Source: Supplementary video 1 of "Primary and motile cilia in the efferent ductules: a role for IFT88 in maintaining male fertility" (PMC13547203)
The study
The authors delete Ift88, a gene for a ciliary transport protein, in the efferent ductules of mice (Villin-Cre) and examine the ductules, their cilia and male fertility. These ductules connect the testis to the epididymis; their lining has multiciliated cells and reabsorptive cells with one primary cilium.

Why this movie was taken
It is the control recording for comparison with Ift88 knockout ductules. A freshly dissected, living ductule from an adult control mouse is filmed in Hanks' solution on a stage set at 35 °C, with a 63x oil objective. One grey-level panel, apparently unstained transmitted light; no fluorescent marker is mentioned. Recorded at 100 frames per second and slowed to 15 for playback; 250 frames. No clock or scale bar is visible in the supplied frames.

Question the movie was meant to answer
Do the cilia of the multiciliated cells move, and if so, how and where?

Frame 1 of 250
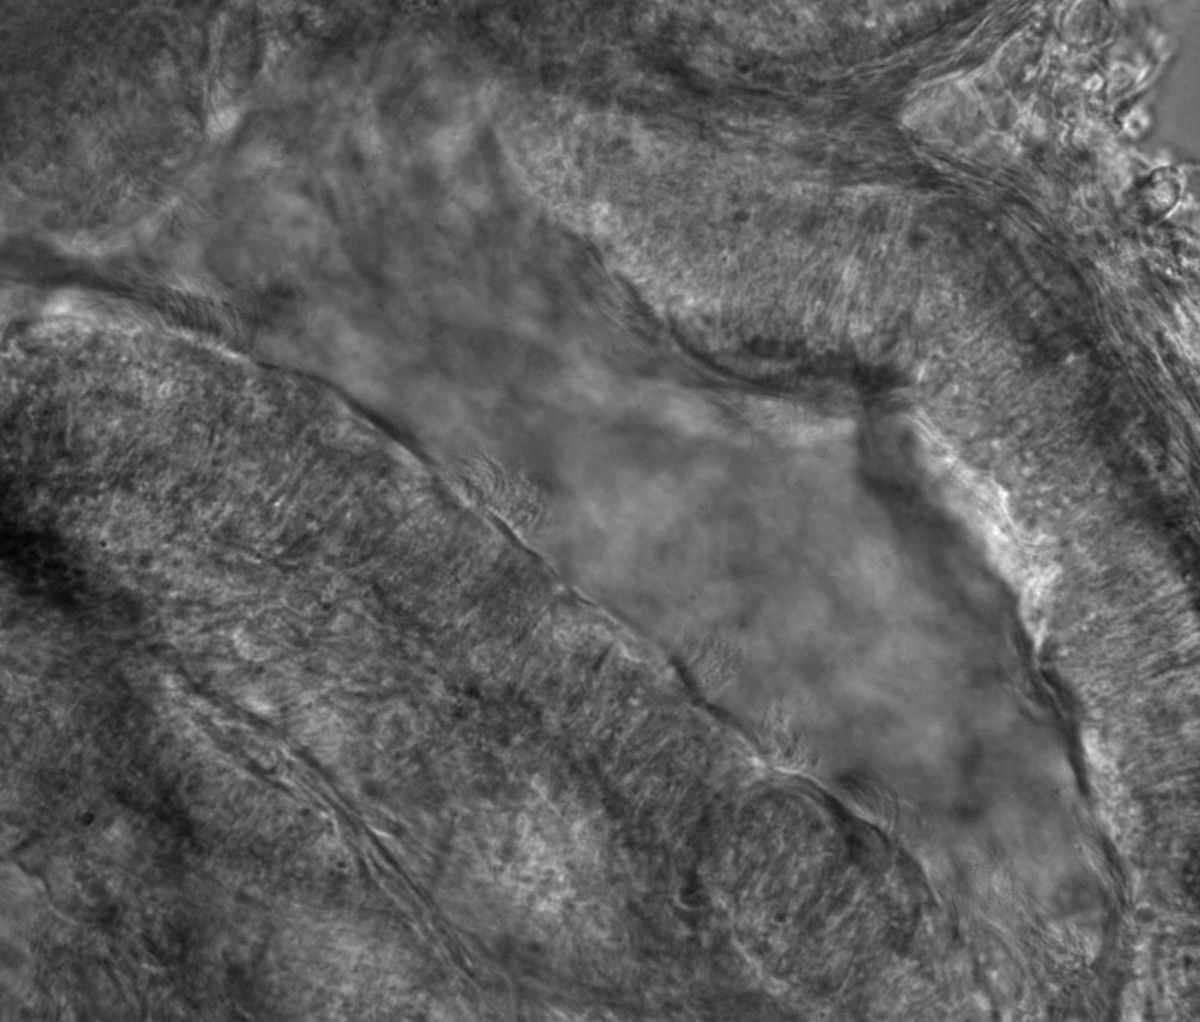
The efferent ductule carries dilute sperm from testis to epididymis, and here its living wall is caught in optical section: a columnar epithelium encloses a wide lumen, with fibrous strands outside that are probably peritubular muscle and connective tissue. Reabsorptive cells take up most of the testicular fluid, concentrating the sperm, while multiciliated cells beat dynein-driven motile cilia into the lumen. Other mouse work suggests that this beating, with its changing direction, mainly stirs the fluid and keeps sperm suspended, while muscle contraction moves them on (reviewed in PMC8834061). IFT88 belongs to the transport machinery that builds cilia, so this probable control shows what cilia do when that machinery is intact.

At this moment, multiciliated cells on the near, sharply focused wall hold separate tufts of fine, curved cilia in the lumen, and finer filaments also fringe part of the opposite wall. Bare-looking apical border lies between the tufts, as expected where reabsorptive cells intervene, although their single primary cilia cannot be resolved in unstained transmitted light. The filaments within a tuft bend together, which fits cilia caught mid-stroke, but one frame cannot separate beating from a resting curve. The lumen is open and shows no recognisable sperm, only a few tiny specks that could serve as tracers.

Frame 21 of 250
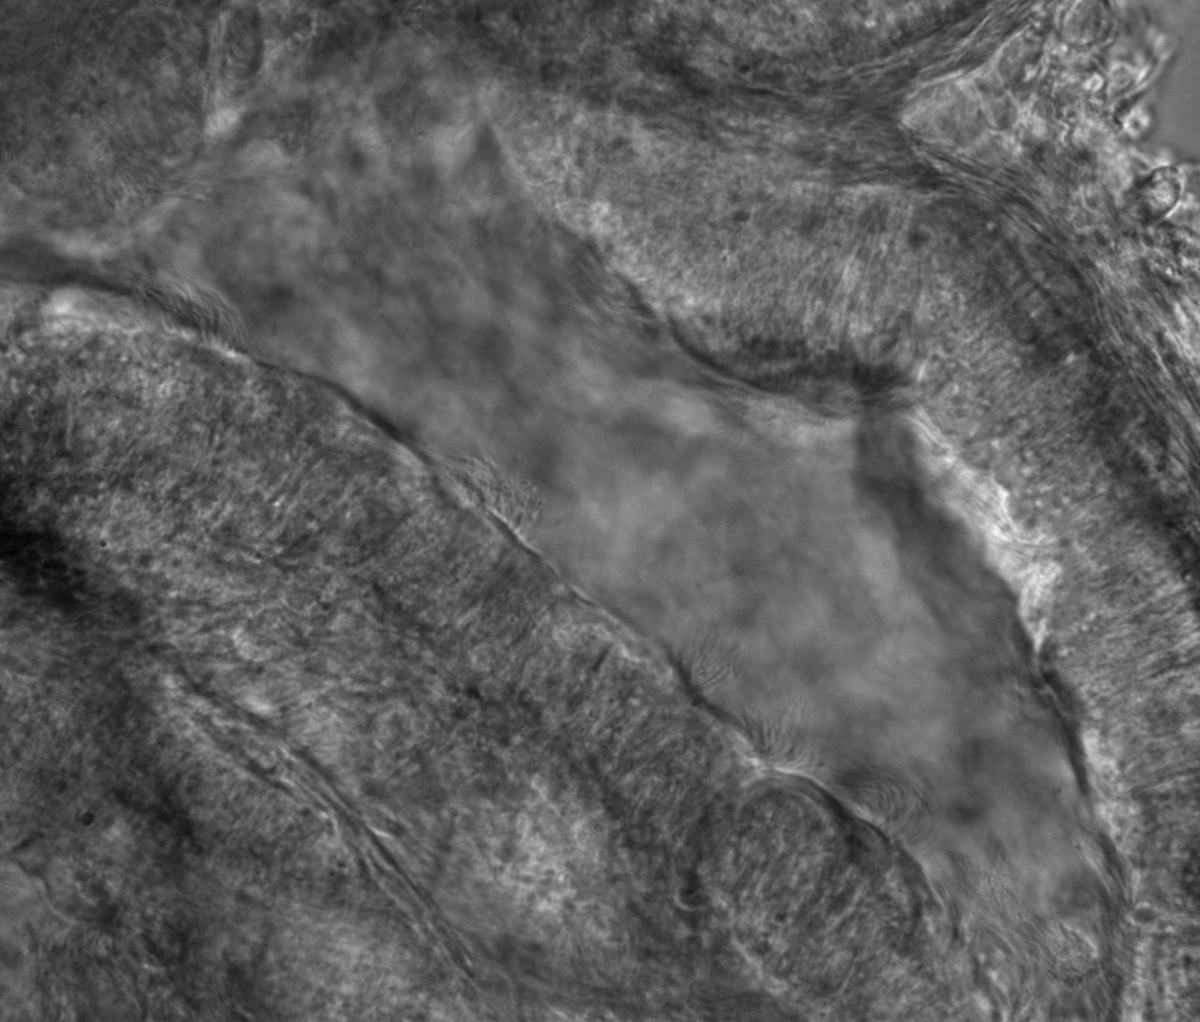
The multiciliated cells are actively beating. Over about 0.2 s of real time, their cilia repeatedly change posture while the apical border and epithelium beneath stay put, so wall contraction or drift cannot explain the motion and a resting curve is ruled out. The tuft just beside the bulging fold goes from upright to swept low within about 70 ms, loops over, then stands as a fan again only after about 200 ms, or five full cycles per second. The tuft on the fold and the splayed tuft beyond regain their shapes much faster, about every 80–90 ms. These neighbouring cells therefore run at different rates, not just in different phases. Filaments along the opposite wall bend too, so both walls beat, while the bare borders between tufts remain still.

Underneath, axonemal dyneins are presumably sliding neighbouring microtubule doublets, with the axoneme's links turning that sliding into bends. Shifting mottling in the lumen is probably out-of-focus cilia. A tiny mid-lumen particle, however, moves about half a tuft's width toward the fold end, roughly along the wall, a first hint of fluid movement.

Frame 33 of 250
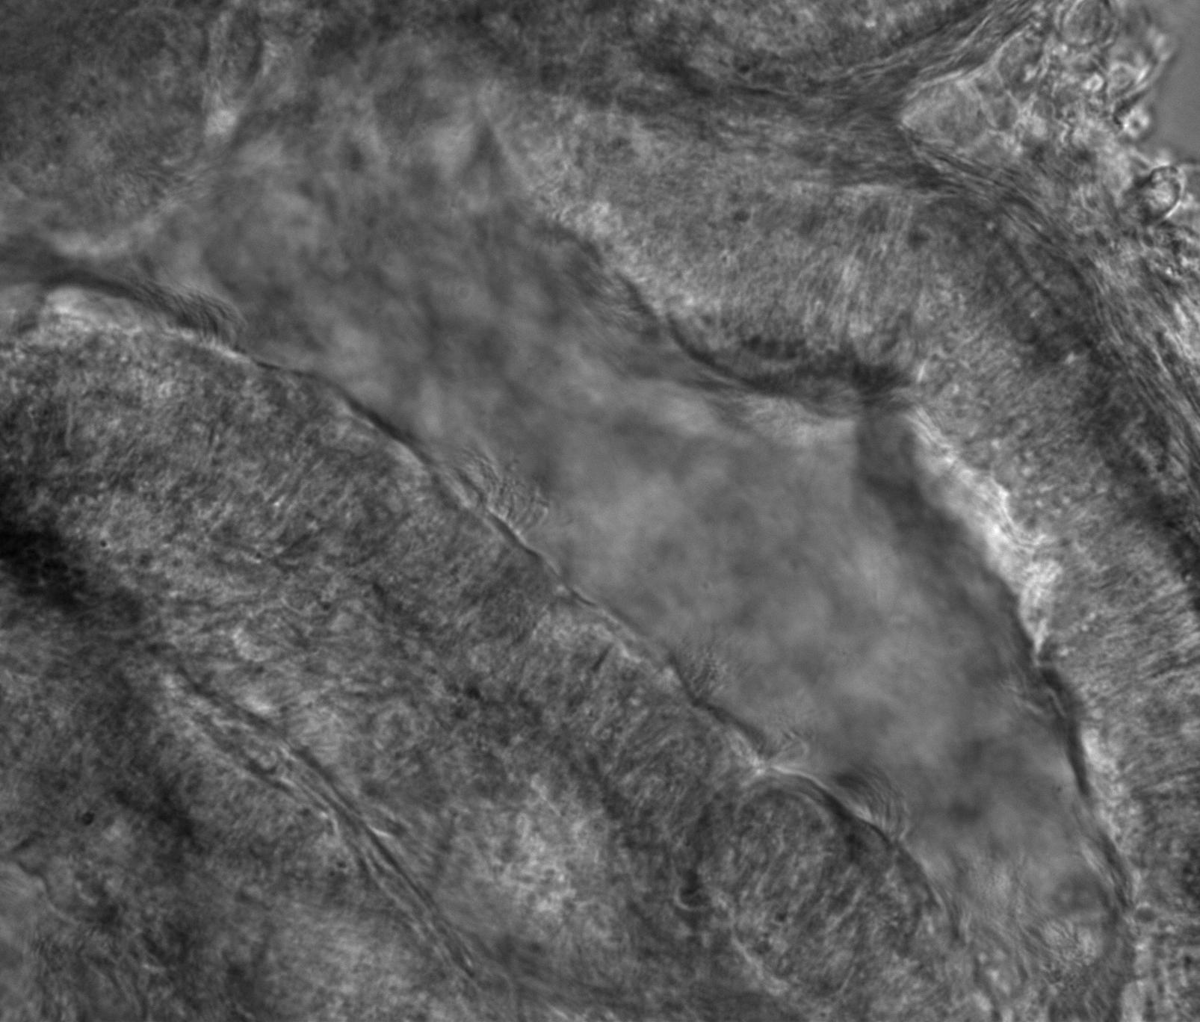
The multiciliated cells keep beating through these 120 ms, and neighbours run on different clocks. In the tuft beside the bulging fold, the cilia start as a fan, sweep low by about 40–70 ms, spread, and end curled over; they do not regain the fan, in keeping with a full cycle near 200 ms. The splayed tuft and the tuft on the fold each come back to an earlier shape after about 80–90 ms, which is 11–12 beats per second.

With rates this unequal, adjacent tufts cannot hold a fixed phase, so any coupling through the fluid must be too weak to lock them. Within a tuft, cilia bend together, plausibly through aligned basal bodies and shared fluid drag. The bare borders stay still. The mid-lumen particle keeps moving toward the fold end, by a little under half a tuft's width, so the fluid there is probably moving along the duct. A darker speck just above the splayed tuft only jitters in place, so flow close to the cilia differs from flow in mid-lumen.

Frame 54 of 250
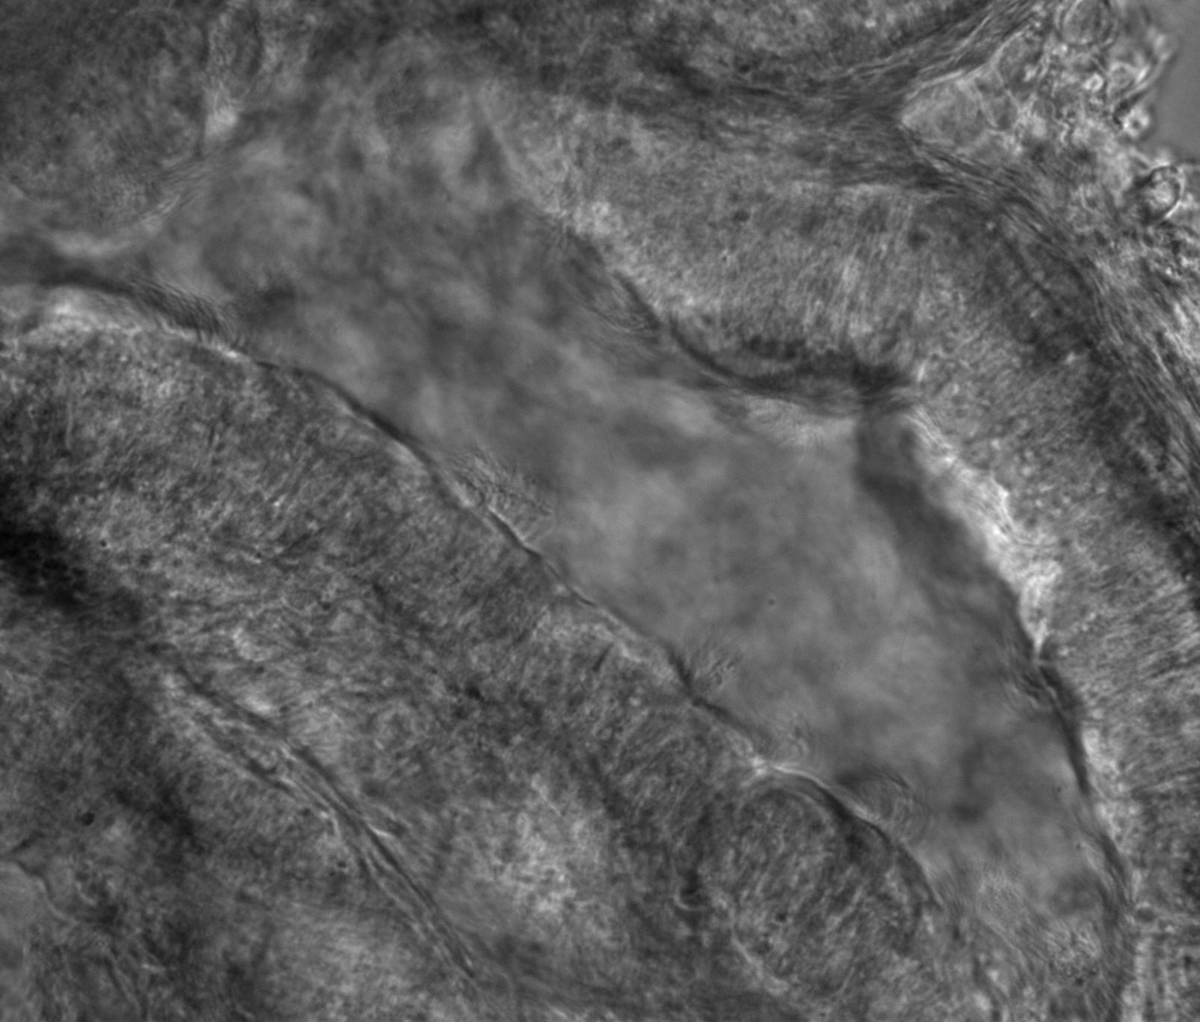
The multiciliated cells sustain their beating over another 210 ms, on both walls. On the opposite wall, the dark fringe lining the lumen changes outline rhythmically while the cell border behind it stays fixed, as expected of a ciliary carpet partly out of focus.

On the near wall, the tuft beside the bulging fold rises from a curl into an upright fan within about 70 ms, lies low, and is curled again after about 200 ms: one full cycle, or about 5 per second. The tuft on the fold fits more than two beats into the same time. The splayed neighbour repeats about every 90 ms with smaller posture changes. That cell may have a weaker stroke, or its cilia may beat partly toward or away from the viewer, as basal-body orientation sets the beat plane.

The epithelium shows no contraction, so cilia remain the only visible motors. The first mid-lumen particle keeps edging toward the fold end as it fades near the opposite wall, and a second, sharper one now enters on a similar course. Two tracers heading the same way make directed fluid movement more likely.

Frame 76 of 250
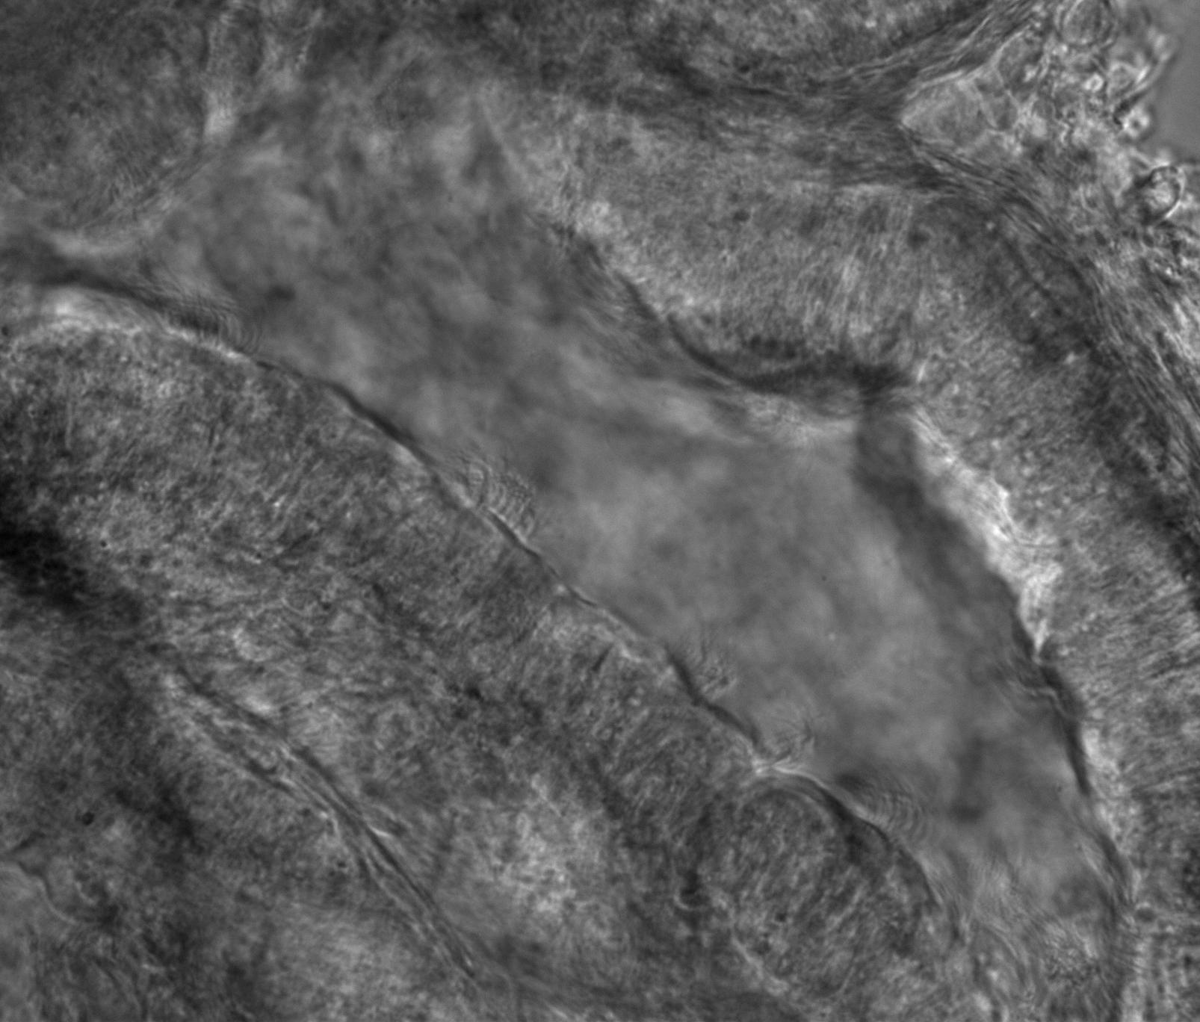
The beating cilia share the lumen with tracers of fluid movement. A tiny particle beyond the near-wall tufts travels roughly parallel to that wall, toward the end with the bulging fold, covering about four-fifths of a tuft's width in 220 ms. Its progress is uneven, and its switch from dark to bright suggests it also shifts in depth. A second, fainter particle closer to the opposite wall moves the same way at a similar speed, so the drift is shared across part of the lumen and is not one particle's accident.

Ciliary stirring could produce such paths, but so could residual pressure flow in the cut ductule, and the testis end is unknown.

The multiciliated cells keep cycling. The tuft just beside the fold goes from curled to an upright fan, drops low, and rises toward its first posture again after about 200 ms, while the tuft on the fold completes more than two beats. Several tufts show nested, evenly spaced arcs, so neighbouring cilia on a cell bend almost alike, probably reflecting aligned basal bodies and hydrodynamic coupling.

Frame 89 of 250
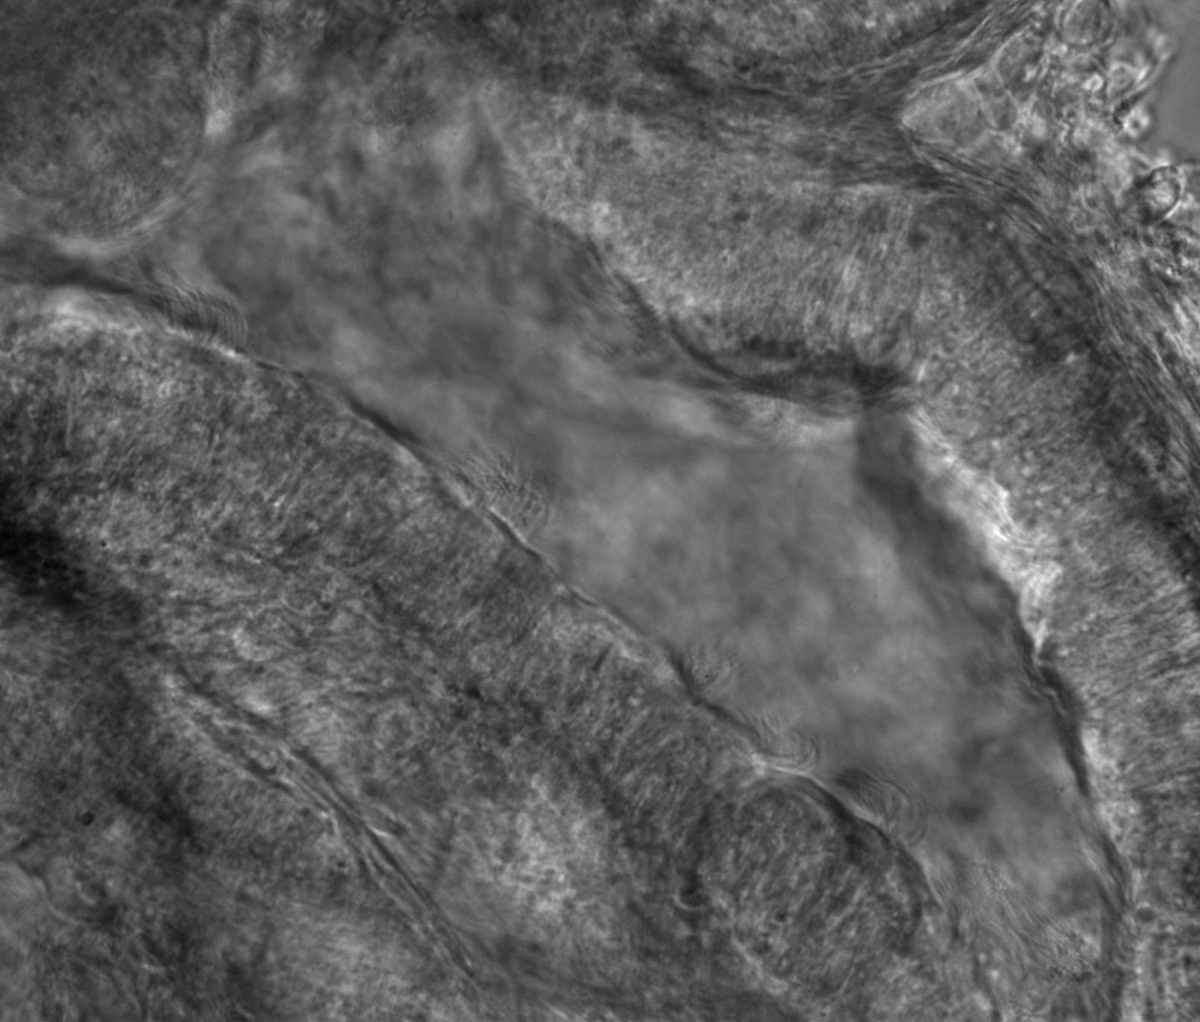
The beating tufts work alongside more convincing directed fluid movement. Three tiny particles at different distances from the near wall now advance toward the fold end together, the clearest by about half a tuft's width in 130 ms. Their steps head the same way, unlike the back-and-forth jitter of diffusion, so mid-lumen fluid is probably carrying them. If a tuft spans 5–10 µm, that is roughly 15–35 µm per second. Pressure from the cut duct could still contribute.

The multiciliated cell beside the fold holds its cilia hooked at first, raises them into a fan by about 60–80 ms, then sweeps them low and curled by 110–130 ms. The ending curl resembles the start only loosely, so this is about two-thirds of its roughly 200 ms cycle, not a full return. The next tuft away from the fold stays splayed, again showing smaller posture changes. In several tufts the curled cilia bow toward the fold end, matching the particles' direction, but whether this is their power stroke is unresolved.

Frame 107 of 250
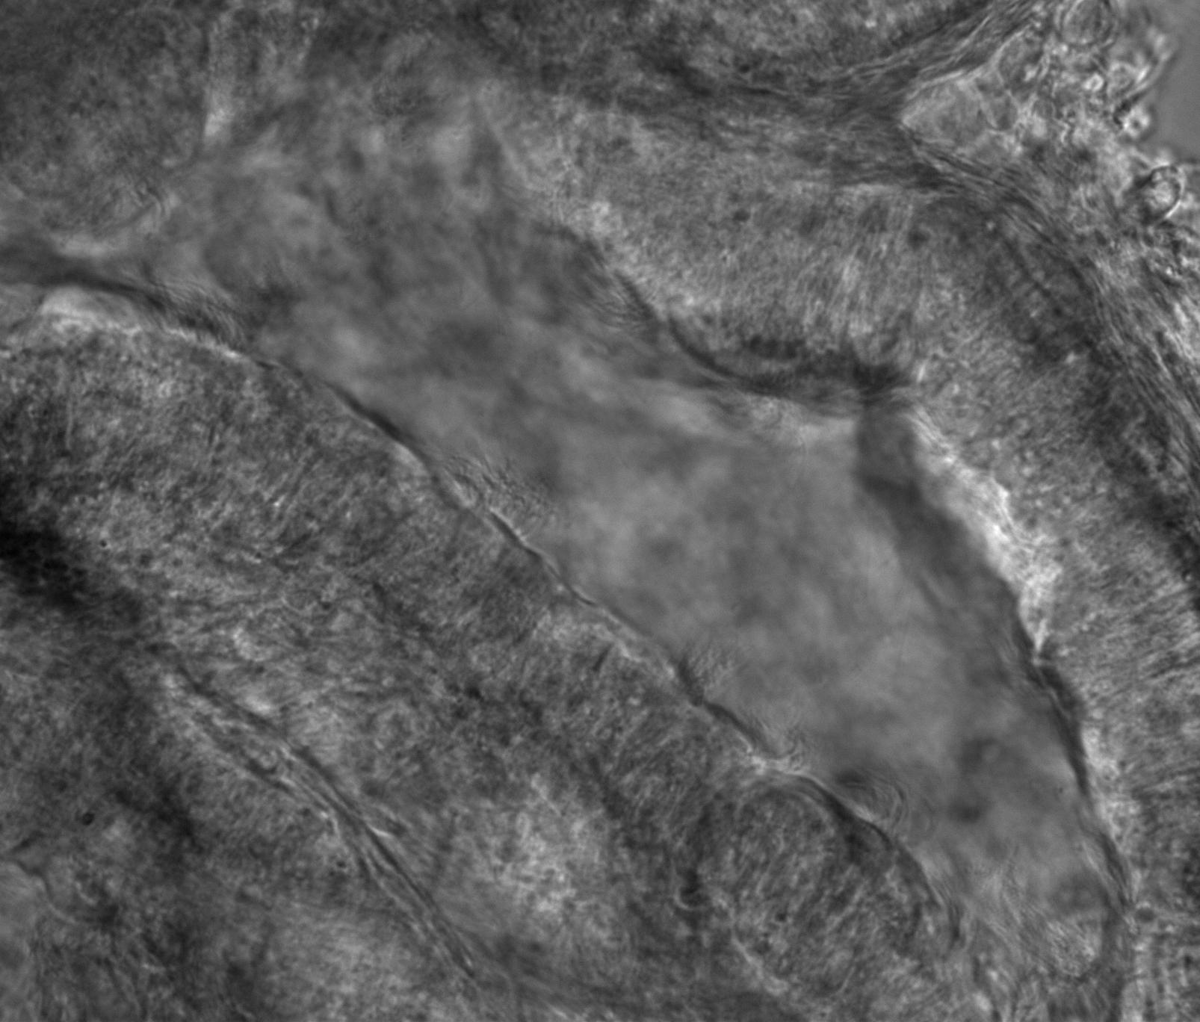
The multiciliated cell beside the fold does not simply repeat every stroke. In 180 ms its cilia lie low, open, curl toward the fold end, sink, stand as a fan and curl again, but the second curl differs in shape and height from the first. Two unlike sweeps therefore fall within one cycle, which fits the full return near 200 ms seen before. Such alternation could come from one cilium set changing beat direction or from two groups of cilia out of step; the view cannot separate them. In other work, efferent-duct cilia are reported to change beat direction constantly (PMC8834061).

The splayed tuft away from the fold repeats about every 90 ms, with small changes. A tuft farther along the near wall changes more slowly, with a loose return near 170 ms. Cells therefore differ in rate, so no wave can pass steadily between them. Presumably each cell's dyneins generate its rhythm, with fluid coupling only loose across the bare borders.

Fine filaments again show along the opposite wall. One particle keeps moving toward the fold end while another fades, so directed drift continues.

